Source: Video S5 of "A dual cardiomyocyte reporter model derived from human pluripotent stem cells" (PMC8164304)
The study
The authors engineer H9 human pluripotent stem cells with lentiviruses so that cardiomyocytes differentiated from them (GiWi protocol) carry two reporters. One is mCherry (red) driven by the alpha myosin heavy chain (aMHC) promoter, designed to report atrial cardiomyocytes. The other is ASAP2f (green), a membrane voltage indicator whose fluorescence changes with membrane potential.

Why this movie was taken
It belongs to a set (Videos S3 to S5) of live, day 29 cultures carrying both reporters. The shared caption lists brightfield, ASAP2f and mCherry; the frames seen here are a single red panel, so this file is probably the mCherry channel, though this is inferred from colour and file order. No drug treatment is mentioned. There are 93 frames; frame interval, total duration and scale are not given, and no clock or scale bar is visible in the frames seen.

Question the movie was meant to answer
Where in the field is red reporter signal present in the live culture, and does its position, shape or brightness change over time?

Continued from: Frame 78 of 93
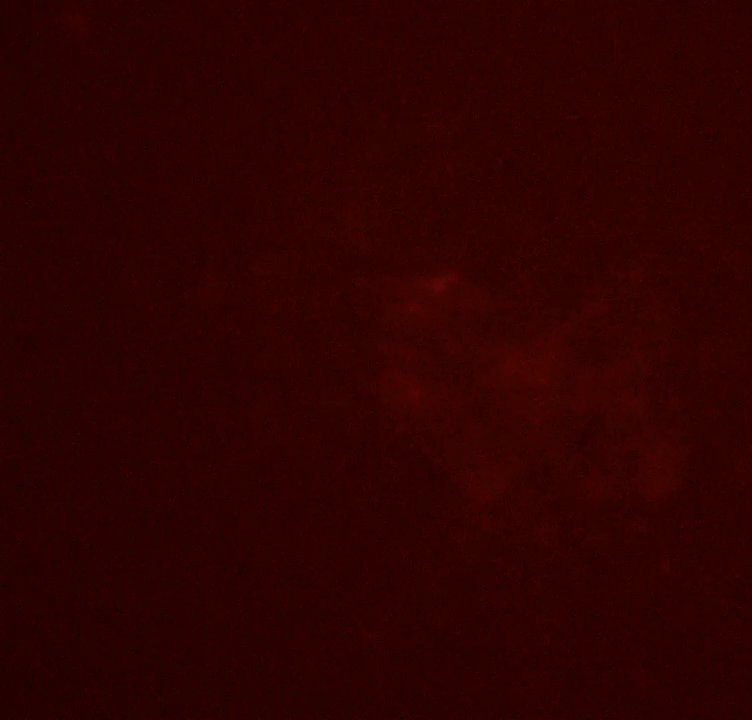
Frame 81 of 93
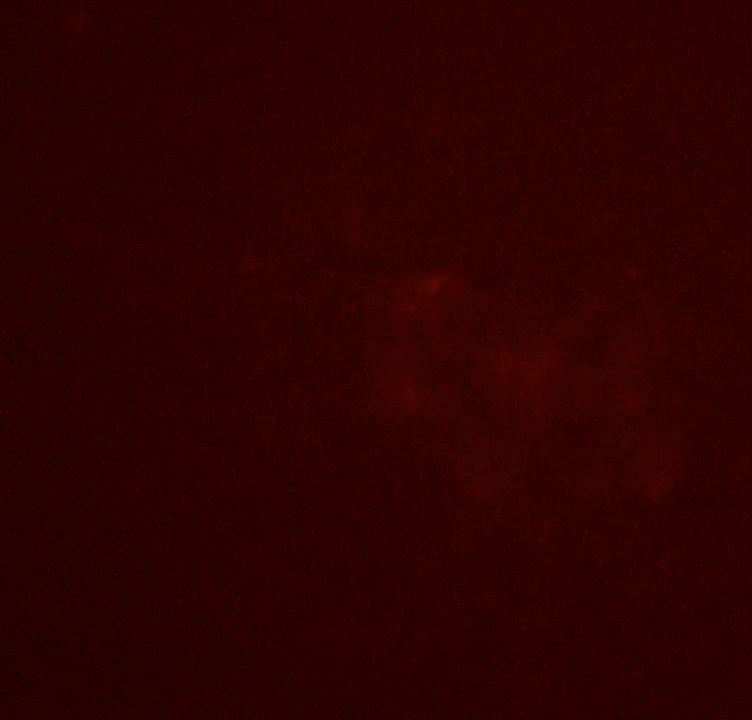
The expressing cells pass the peak of the second contraction and are clearly relaxing by frame 81. The upper-edge streak is still fully inward at frame 79, then slides outward over frames 80 and 81 and regains about two fifths of its displacement. The flank knot recoils by nearly as much. The cable spots begin releasing a little later and keep about three quarters of their displacement, while the lower lobe's tip is most displaced at frame 80 before turning back. The curved rim of the nearer flank is starting to reappear.

The first beat had reached nearly the same state at the same delay after onset, again with the cable and lower tip lagging the upper edge, so the two beats follow a reproducible course. Calcium is probably falling as pumps and exchangers clear it, leaving fewer attached cross-bridges to resist the stretched surroundings. The spot beside the streak and the knot change only within flicker, so there is no sign of new mCherry.

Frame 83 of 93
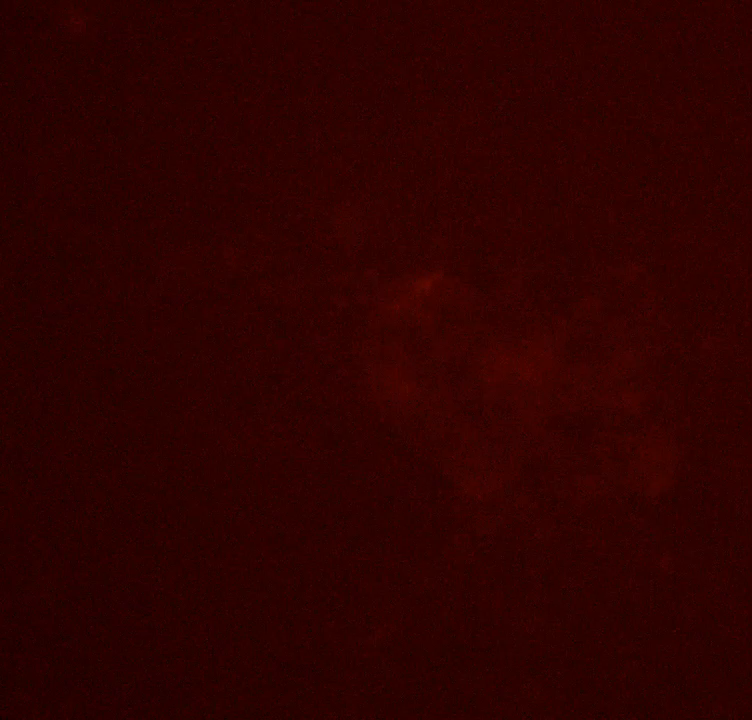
The expressing cells recoil at their fastest here, and the upper edge has almost reached rest by frame 83. The upper-edge streak makes its largest outward step by frame 82 and keeps less than a tenth of its displacement at frame 83. The flank knot returns alongside it. The cable spots spring back strongly in both frames but still hold about a quarter of their displacement, so the cable remains shortened after the upper edge has nearly relaxed. The far lobe keeps a slight crosswise displacement. The nearer flank's curved rim is visible again around the dim gap.

Even at its fastest, recoil is several times slower than the shortening. Calcium is probably low enough for cross-bridges to detach faster than they form, so stretched cells and matrix can pull the tissue back. Release falls at about the same delay after onset as in the first beat, suggesting a reproducible contraction cycle. The clearer rim fits movement and refocusing of the same mCherry, not new expression.

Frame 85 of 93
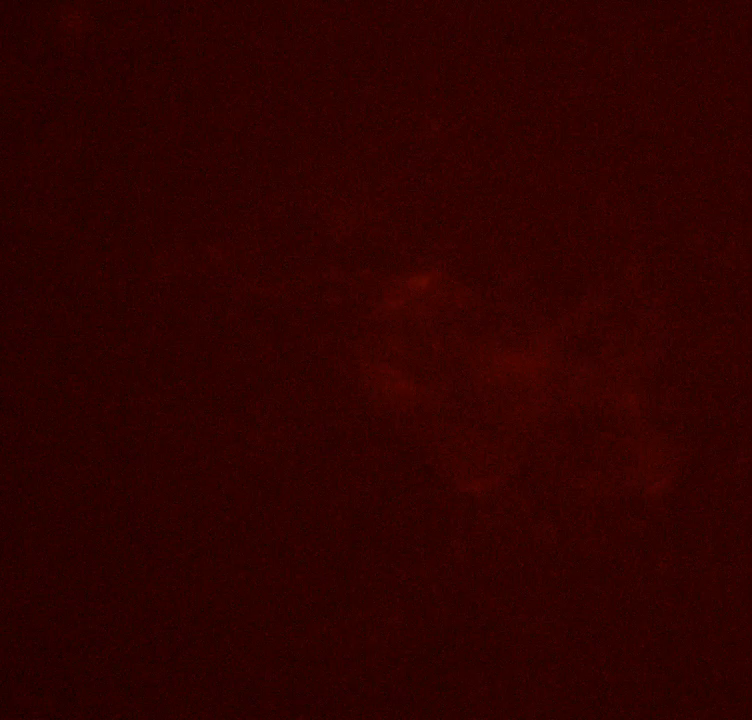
The expressing cells finish their second recoil and swing slightly past rest. The upper-edge streak crosses its resting place by frame 84 and lies slightly outward of it at frame 85, as at frame 35 after the first beat. The flank knot and the cable spots reach rest at about frame 84 and are also slightly beyond it by frame 85. The far lobe is still slightly displaced in its crosswise direction, so it again settles later than the upper edge.

This comes about nine frames after onset, when the first recoil had also gone slightly too far, so the whole cycle repeats closely. Most cross-bridges have probably let go as calcium approaches its diastolic level, and elastic neighbours and matrix are restoring cell length, with a small rebound.

The bright line at the tip of the lower lobe is a lasting feature of the resting mass that is clear again as the lobe returns to its place. The thinner central haze is not evidence of lost mCherry.

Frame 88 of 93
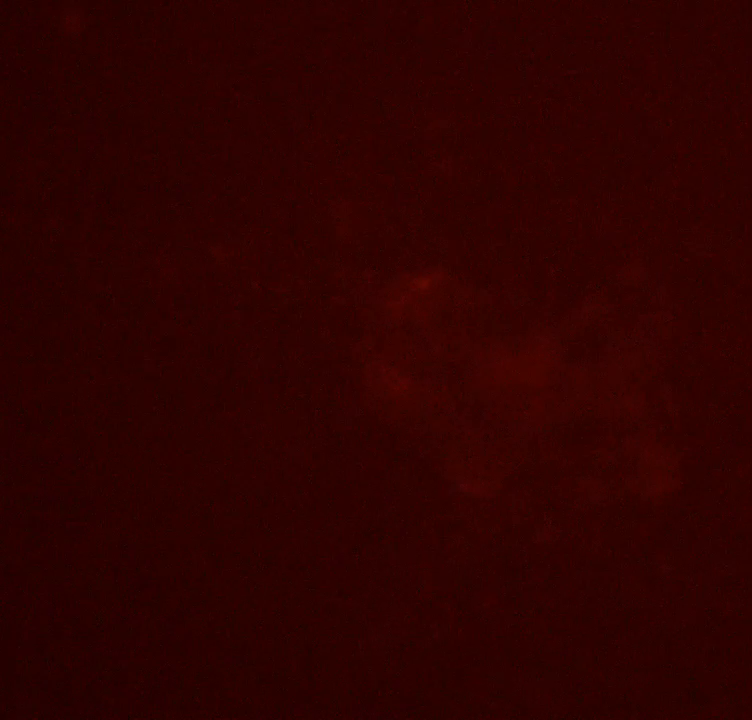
The expressing cells settle back into rest, so the second contraction and release is complete. The upper-edge streak eases inward from its slight overshoot and is at its resting place by frame 87; the cable spots and far lobe are also back by then, with no new pull inward. Both beats therefore ran from onset to near rest in about nine or ten frames and needed a few more to settle, with the same overshoot, which suggests that calcium release, clearance and elastic recoil follow a similar course each time. Calcium is probably back near its diastolic level, with few cross-bridges attached.

If the 51-frame interval repeats, the next beat would fall near frame 127, after the recording ends, so this movie alone cannot test regularity.

The line at the lower tip varies slightly in brightness without moving, which fits flicker. The fuller central haze likewise does not show new mCherry.

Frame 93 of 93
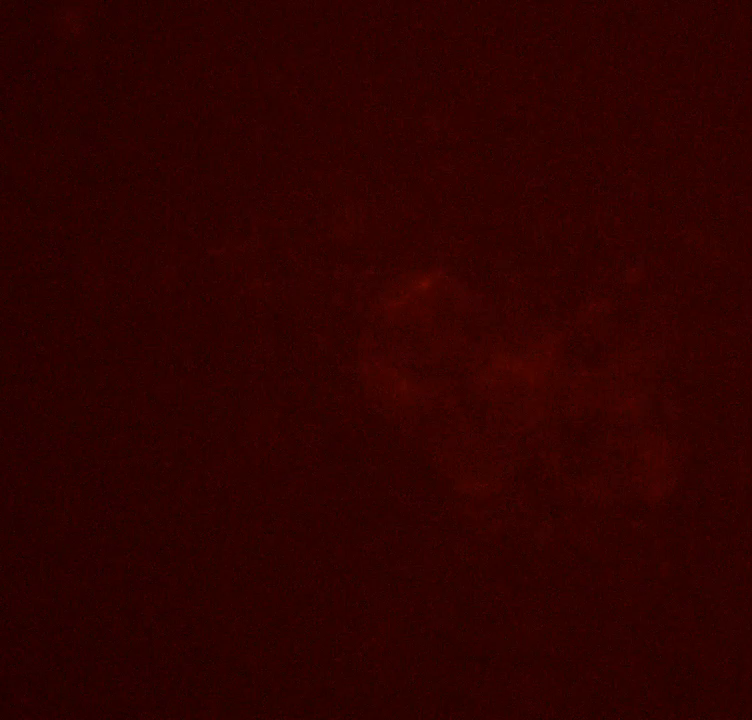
The expressing cells stay at rest to the end of the recording, with no third contraction. The upper-edge streak, the tip of the lower lobe, the far lobe and the cable spots hold their places from frame 88 through 93, so the tissue had finished recoiling and probably remains in diastole, waiting for the next depolarisation. The streak, the flank knot and the line at the lower tip vary only within flicker, and nothing nearby moves.

Over the whole movie, αMHC reporter signal stays mainly in one mass, with fainter spots along the cable and beyond. The tissue deforms and returns twice, the cable spots moving about two and a half to three times as far as the upper-edge streak. Mean signal in the mass at rest falls by only about 2%, small enough for slight photobleaching, as expected for stable mCherry carried by beating tissue. The movie therefore shows that reporter-bearing tissue moves with contraction, and that tissue between the cable spots and the mass shortens. It cannot show whether those cells are atrial, how much force the brightly reporting cells generate, or whether they beat regularly.

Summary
In this day 29 culture derived from human pluripotent stem cells, cardiomyocytes probably fire action potentials that release calcium, engage cross-bridges and pull on coupled neighbours. Calcium is then cleared and the stretched tissue recoils. This movie shows only the mechanical result, carried by αMHC-reporter signal, presumably mCherry. Companion recordings of the same field show a thick mass tapering into a cable (brightfield), and ASAP2f dimming with each contraction, including in cells that barely move. ASAP1, a sensor of this family, dims on depolarisation (PMC5902623), so the contractions probably follow action potentials.

The expressing mass rested until about frame 25. It was pulled inward within two frames, peaked around frames 27 to 28, recoiled steadily from about 28, was near rest by 33 to 34, overshot slightly at 35 and settled by about 38. After about 40 frames of rest the cycle repeated: onset 76, peak 78 to 79, recoil over 80 to 84, slight overshoot at 85, settled by about 87. It then rested through frame 93. Onsets lie 51 frames apart; each beat took about nine or ten frames from onset to near rest. Real time is unknown.

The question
The movie answers this partly. Reporter signal is concentrated in one branching mass, with a bright upper-edge streak, a flank knot and two lower lobes; much fainter spots lie along the cable and farther out (frames 1, 50 and 93). Position and shape change reversibly twice, in frames 25–37 and 76–87; displacement is clear at 28 and 79 and partly recovered at 31 and 81. Resting layouts at 1, 50 and 93 match closely. Brightness shows flicker and defocus; mean resting signal in the mass falls only about 2%. Weak signal blurs the boundary of expression. The channel is inferred, though the pattern fits the same field and differs from that of ASAP2f. Atrial identity and voltage cannot be read from this signal.

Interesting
First, cable spots move about 5.5% of the field's width toward the mass, two and a half to three times as far as the upper-edge streak, while the far lobe barely moves. The stretch between spots and streak shortens by about 12%, and the mass from streak to far lobe by about 7%. A passive cable pulled from one end would lengthen, so weakly reporting cells probably generate much of the force. Brightfield shows the same gradient. Confidence is moderate to good that this tissue shortens, and moderate that the shortening is active. Cardiac troponin T and mCherry staining, or cutting the cable, would test it.

Second, both beats shorten within two or three frames but recoil over about six, with little hold and a small overshoot; cable and lower tip lag the upper edge. Slow calcium clearance could cause this, as could long action potentials or tissue viscoelasticity. The timing is secure, the cause is not. Simultaneous ASAP2f and calcium imaging at a known frame rate, with SERCA inhibition, could separate them.

Third, rest greatly outlasts contraction. The ASAP2f recording holds three beats, also about 51 frames apart, so beating is probably fairly regular if the frame rates match, which is not stated. Longer recordings, electrical pacing and funny-current block with ivabradine would test what sets this slow pace.

